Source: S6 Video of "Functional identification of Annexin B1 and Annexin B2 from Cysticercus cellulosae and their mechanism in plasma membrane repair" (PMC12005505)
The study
The authors study two annexins, calcium-dependent phospholipid-binding proteins, from Cysticercus cellulosae, the larval stage of the pork tapeworm Taenia solium. Among other tests, they express each one in cultured mouse C2C12 myoblasts, wound the plasma membrane with a laser, and ask whether the annexin affects what the cell does afterwards.

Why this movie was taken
It is the bright-field view of a C2C12 cell transfected with Annexin B1 (pCDNA3.1-His-B1) and injured in medium with Ca2+. A separate movie gives the fluorescence view with FM1-43, a dye used to follow membrane integrity; no dye signal is visible in this greyscale view. A 405 nm laser irradiates a circle of 1–2 µm; the methods state 100% power for 40 s. The dashed arrow points to the injury site. Single panel, 60× objective, three images before injury and then one every 10 s for 6 min. The printed clock runs from -00:30 to 06:00 (min:s, injury at 0). Scale bar 5 µm.

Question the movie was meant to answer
Does the shape or outline of the cell change after laser injury, at the arrow or elsewhere, and when?

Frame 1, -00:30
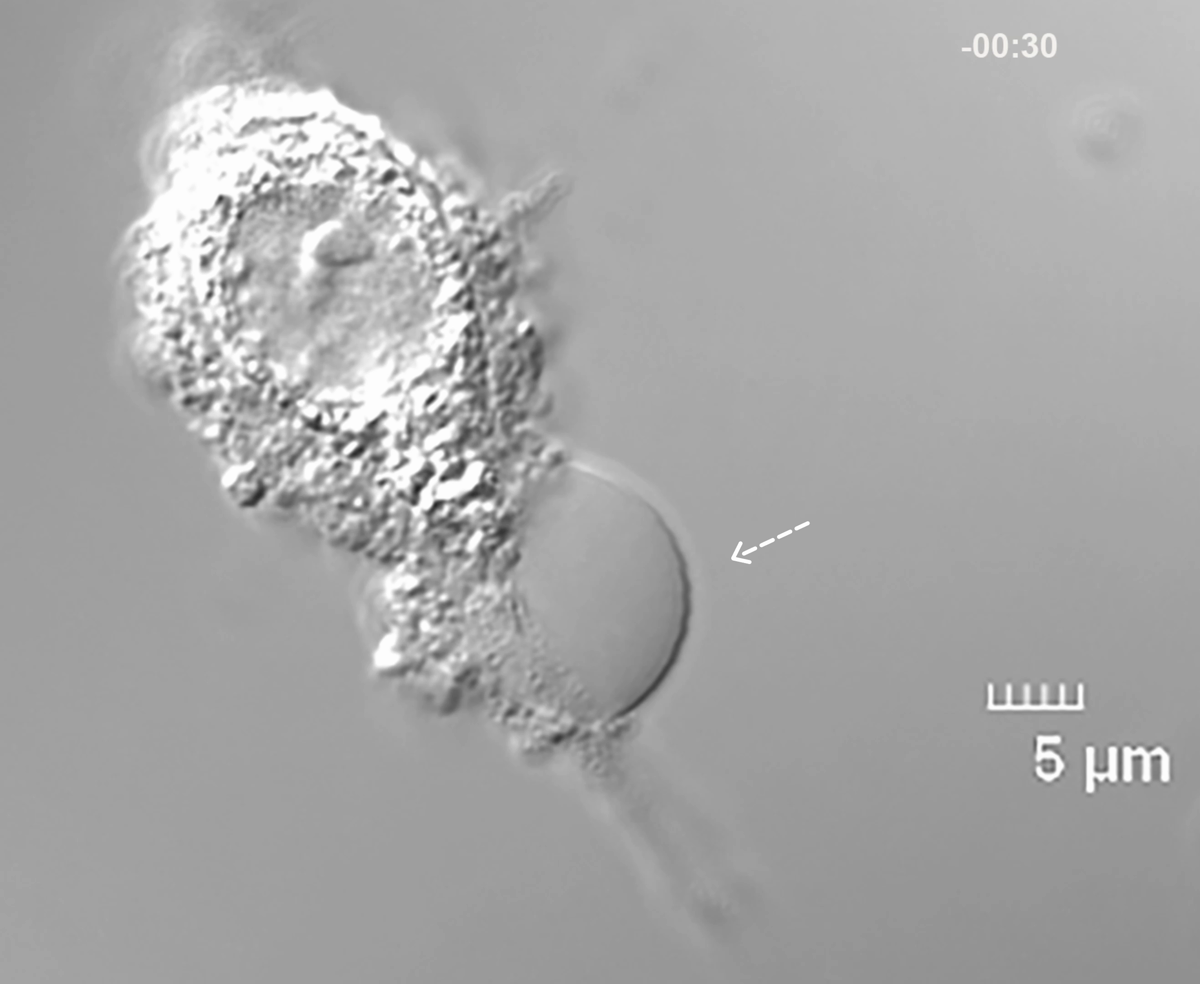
This is a single C2C12 myoblast whose plasma membrane separates Ca2+-rich medium from a cytosol kept at very low Ca2+. Normally the membrane is held to a contractile actin cortex beneath it. The laser is about to breach this barrier. In other cells, Ca2+ entering through a wound recruits annexins to acidic phospholipids, where they help cap, fold or shed damaged membrane. The test is whether a cell given parasite Annexin B1 changes shape afterwards; the annexin itself is invisible here.

The cell is intact enough to keep a clear nucleus with a prominent nucleolus, ringed by cytoplasm packed with organelles and vesicles. It is compact and poorly spread, with one thin process trailing from its narrow end, so it is probably partly detached or stressed, perhaps by transfection.

Importantly, it already carries a large bleb, about 13 µm across, and the arrow points to its outer edge. The smooth, organelle-free interior and taut, rounded margin suggest membrane that has come off the cortex and been inflated by cytosolic fluid, while the granular cytoplasm stays behind at its base. Because this bleb precedes injury, the laser did not cause it; only later growth, shrinkage, rupture or new blebs could count as a response, and even those need comparison with its pre-injury behaviour.

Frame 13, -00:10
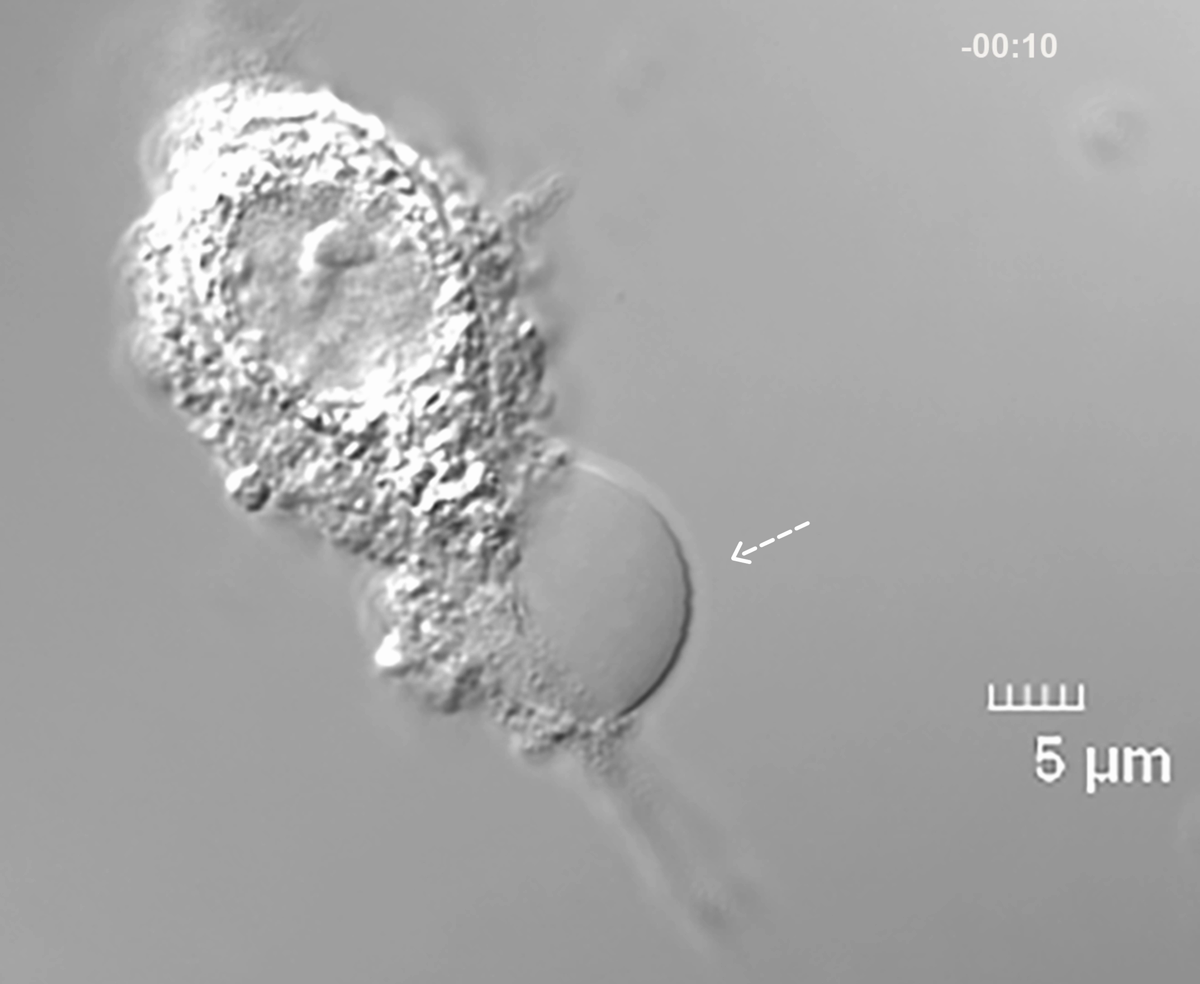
The cell holds most of its shape through the last 20 s before injury, and this is the baseline for judging the laser's effect. The large bleb is close to steady: its margin moves outward by no more than about 0.1 µm, partly because the cell body shifts slightly the same way. Its edge stays smooth and thickly contrasted, and no organelles enter its clear interior. The nucleus, surrounding granules, trailing process and a short finger-like projection beside the nucleus also keep their form.

In other cells, a dynamic bleb typically expands over several seconds to about half a minute, then is drawn back over a minute or two as actin and myosin rebuild a cortex beneath its membrane. This one is in neither fast phase, so internal pressure is probably balanced by tension in its membrane, with or without a thin new cortex, which this view cannot show.

The exception is the nuclear end, where a faint, rounded, out-of-focus outline spreads a little outward and blurs. It may be a second bleb already growing, so later change there cannot simply be credited to the wound. A rapid change elsewhere after time 0 would stand out from this baseline.

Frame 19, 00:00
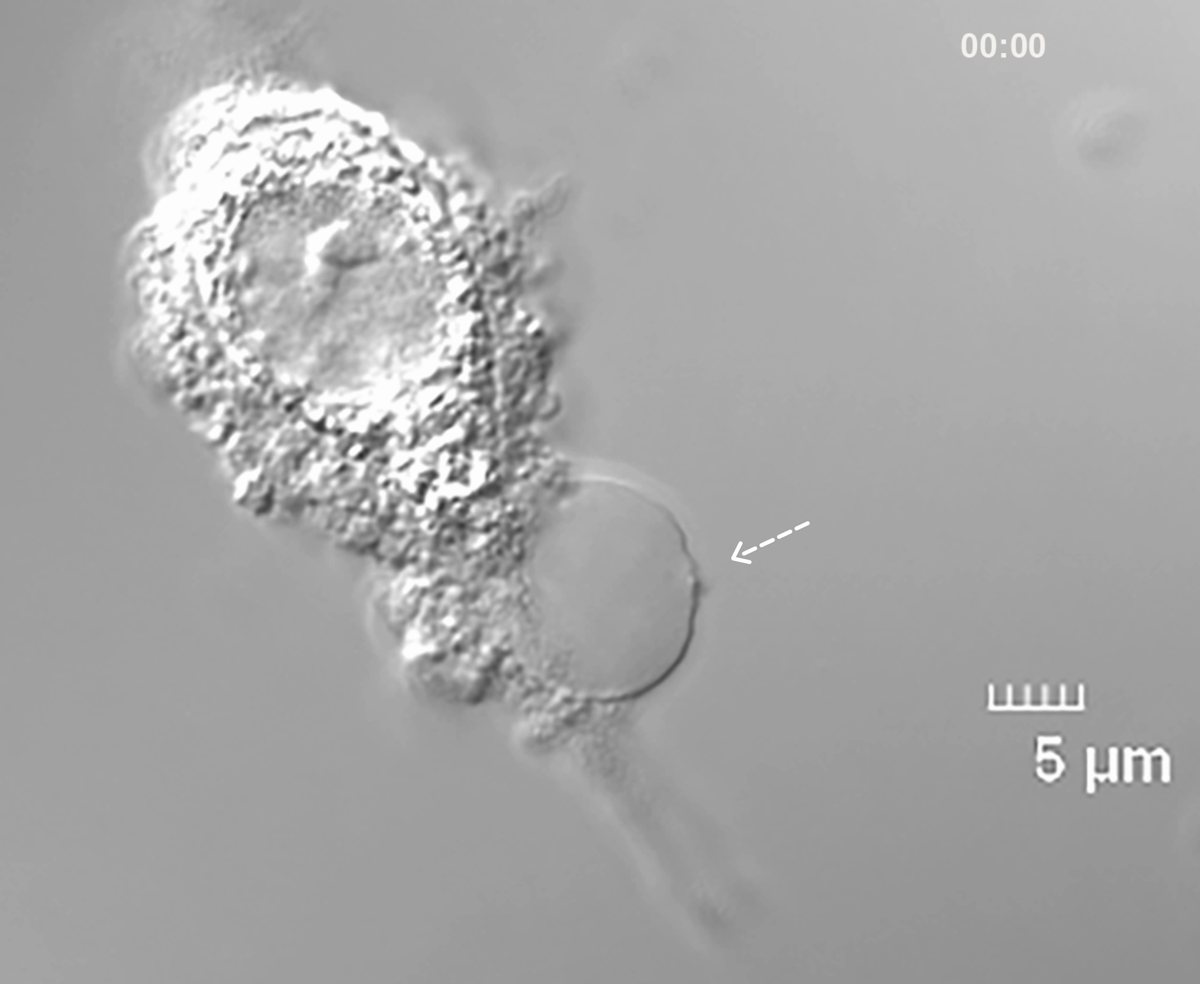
The injured bleb abruptly loses much of its optical contrast as its membrane is damaged, probably because cytosol has leaked out or been diluted through the wound. The shading inside its rim, which reports how far its contents differ optically from the medium, falls by about half, and the thick edge thins. At the arrow the smooth membrane is now kinked around a tiny nub. An early Ca2+-driven patch would fit, but direct laser damage would look the same, and the annexin cannot be seen.

The bleb does not collapse. It becomes rounder, about 1.3 µm shorter along the flank, while its outer margin moves out by about 0.4 µm. The narrow end of the cell body rounds into a lobe and is drawn about 1 µm toward the bleb, whereas the trailing process stays put. Contraction of actomyosin around the bleb's base, perhaps activated by Ca2+, could pull both together; loss of tension could also let the cell recoil. The projection beside the nucleus also starts to bulge near its tip.

The unchanged blur of the process and of a distant speck makes a focus shift an unlikely explanation. If the 40 s irradiation fell between these images, the real interval may exceed 10 s, making speed uncertain.

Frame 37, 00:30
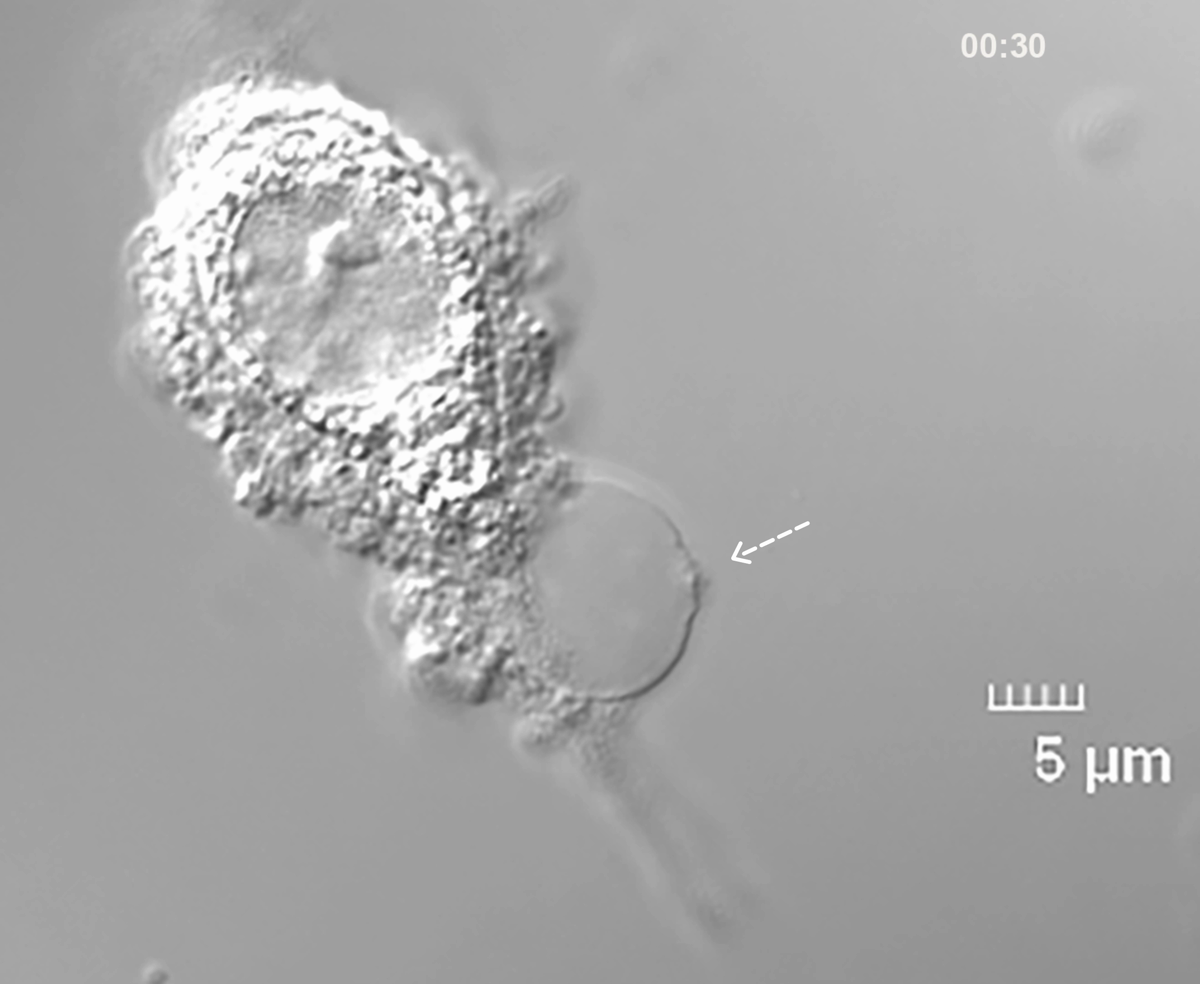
The injured bleb neither ruptures nor retracts over these 30 s, so the sharp change in shape that came with the laser has given way to a near-plateau. Its outer margin moves by 0.1 µm or less, but its edge and interior shading keep fading slowly, as if its contents are still exchanging with the medium. The membrane beside the arrow stays kinked around the small nub, and the wrinkling now reaches slightly farther along the edge. A fully taut membrane would tend to smooth out, so this stretch is probably locally slack, or stiffened by clumped, cross-linked membrane or new cortex. Annexin-driven folding would fit, but so would lasting laser damage. Whether the hole has resealed needs the FM1-43 view.

Elsewhere, the rounded lobe persists and the clear fringe on the opposite flank does not grow. Beyond the nuclear end a very faint curved membrane outline is becoming visible and moves out by 0.1 to 0.2 µm, so a second bleb may be filling slowly there. The projection beside the nucleus keeps its swollen tip, and a tiny rounded bump on the flank above the large bleb is somewhat clearer, perhaps a micro-bleb. The nucleus and granular cytoplasm hold their form.

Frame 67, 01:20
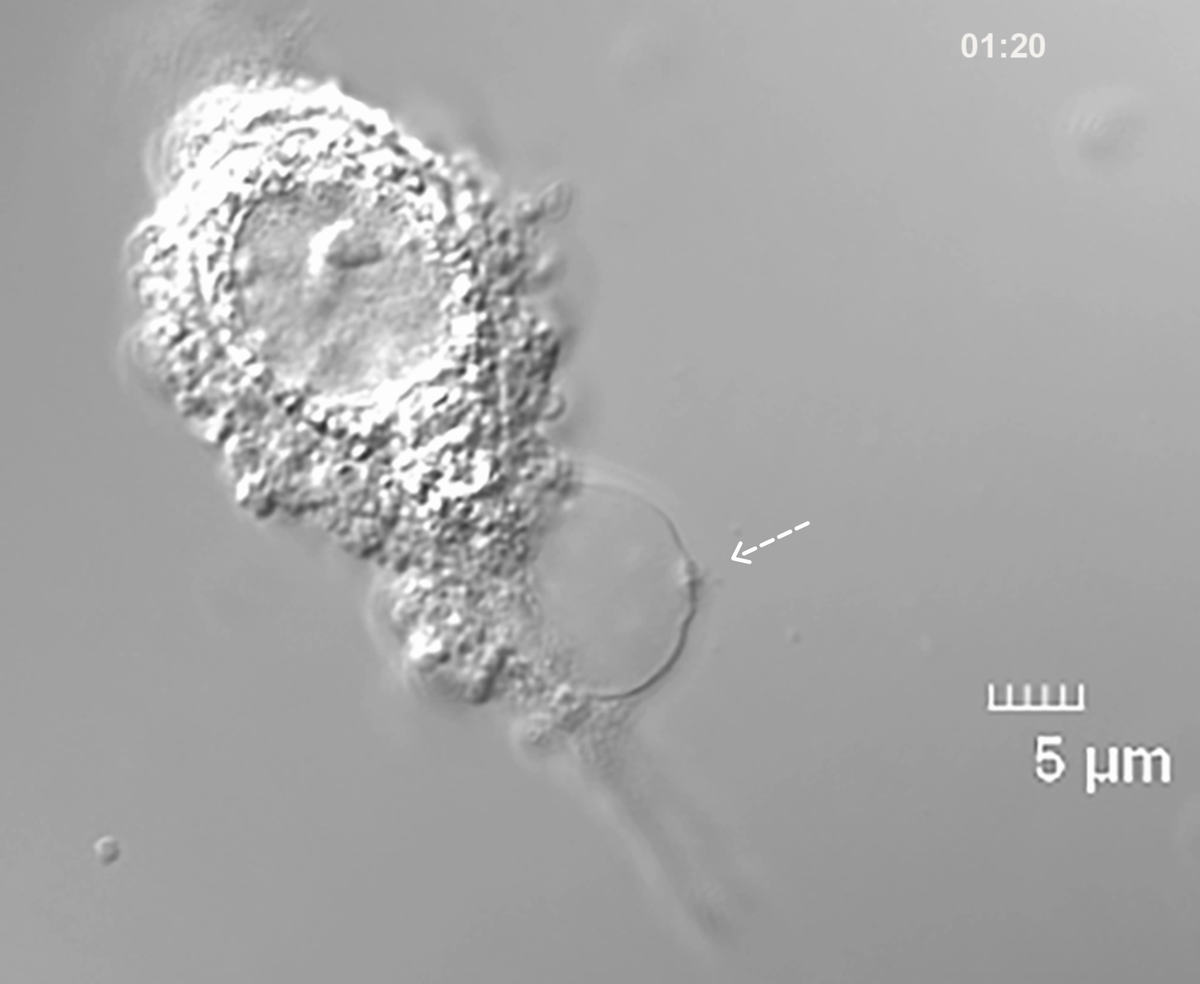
The injured bleb draws in slightly, losing about 0.15 to 0.2 µm from its whole exposed margin, mostly before 01:00, and then steadies. Its contrast also keeps fading, so slow fluid loss through an open or leaky wound is a reasonable explanation; fluid returning to the cell body or weak pull from a new cortex could do the same. The quick, full retraction that other cells complete within a minute or two does not occur.

At the arrow, the kinked membrane has gathered into a more compact knot, with a slightly flattened edge on the nucleus side. Damaged membrane may be clumped or folded locally, as a Ca2+-driven annexin cap might do, although passive settling of laser-damaged membrane would look similar. The knot stays attached, so shedding is not seen.

Beyond the nuclear end, a smooth curved membrane now stands out and advances by about 0.3 µm, so a second, clear bleb is slowly inflating far from the wound. Pressure in the cell body may be filling it, or water may be entering after the injury; its faint outline was present beforehand, so the wound need not have started it. The fringe on the opposite flank does not expand. The nucleus and cell body keep their size, with only small jostling among the granules.

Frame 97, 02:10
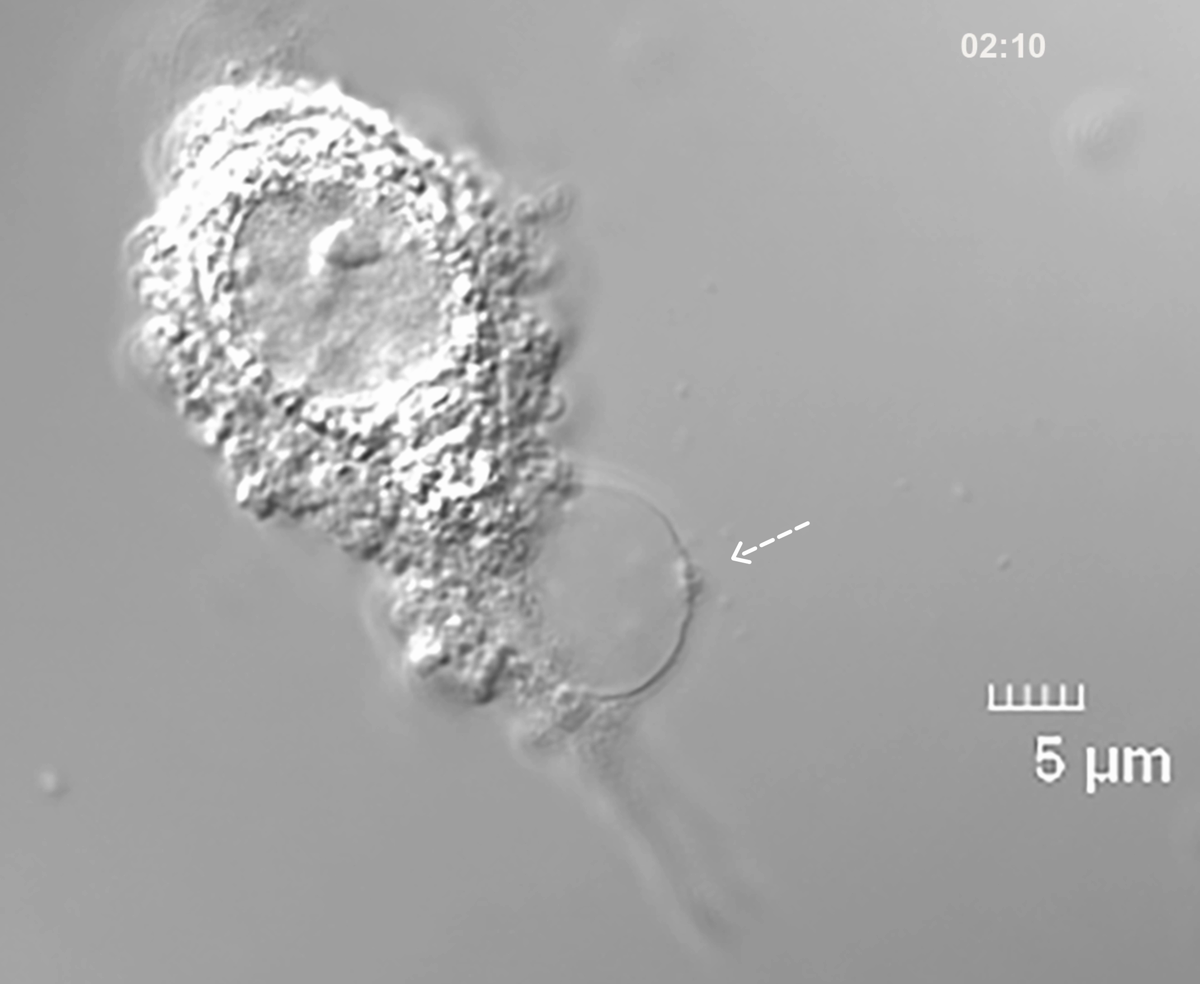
A second bleb keeps inflating at the nuclear end, and a loose granule now enters it. The bleb's curved membrane advances by another 0.2 µm or so. A granule that had sat at the edge of the granular cytoplasm leaves its place at about 01:50 to 02:00 and moves freely in the clear space under the curved membrane. That space is therefore probably fluid, with the dense cytoplasm and its cytoskeleton held back at the base.

The injured bleb ends these 50 s at almost the size it had at 01:20, but it was not still between. Its wound side bulges outward by about 0.2 µm near 01:50, then sinks back slightly past its starting position. Pressure and membrane tension may be briefly out of balance around a soft or leaky patch, or the slack tag may simply flex. Its edge fades only a little further, so exchange with the medium may be nearly complete. At the arrow, the knot becomes a short, rough stretch along the membrane.

Specks in the medium lie far from the cell as well as near it, so they are not evidence of shedding. The nucleus and packed granules barely move, and no whole-cell swelling or contraction is visible.

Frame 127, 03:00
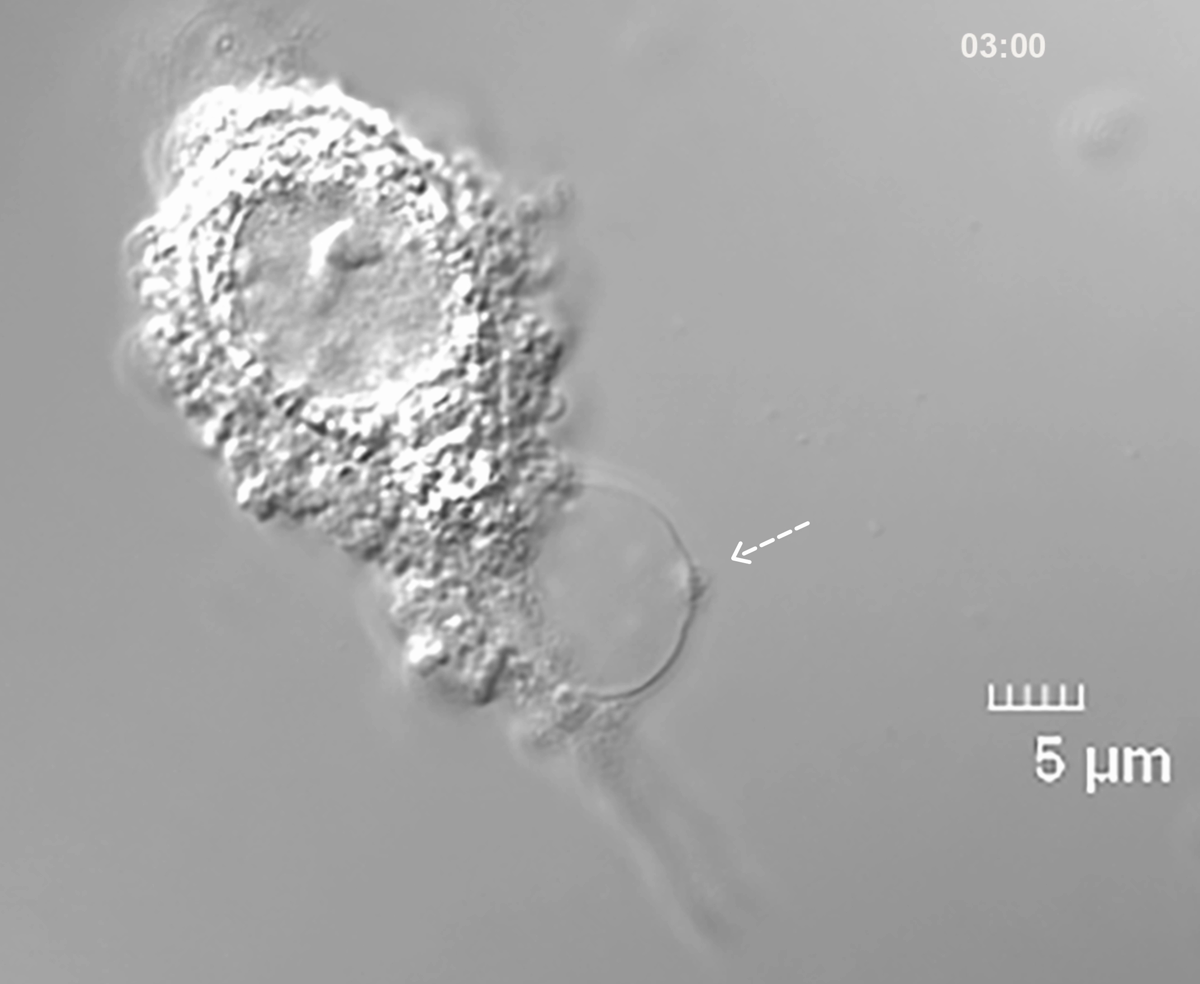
The injured bleb stops drawing in and begins to refill very slightly. Its margin is at its innermost near 02:20, then moves outward by about 0.1 to 0.2 µm by 03:00, while its interior stays clear. The shift is small, but the neighbouring cell body does not move with it. Fluid entry now probably just exceeds loss, because solutes draw in water or because the cell body pushes fluid across. In other cells, a bleb that rebuilds a contractile cortex is usually drawn back by this time, so actomyosin pull is probably weak here, a state that already existed before injury and cannot be credited to Annexin B1.

At the wound, the rough stretch looks more like a single small nub again, but its shape wavers from moment to moment. That argues against steady settling into a patch and fits a flexible tag of damaged membrane still attached to the bleb.

The bleb at the nuclear end also grows by about 0.2 µm. The loose granule inside it moves by up to a few micrometres between images and changes direction, yet stays beneath the curved membrane. This fits diffusion in a closed, fluid-filled space. Most granules in the cell body barely move, so they are probably crowded or held in a stiffer cytoplasm.

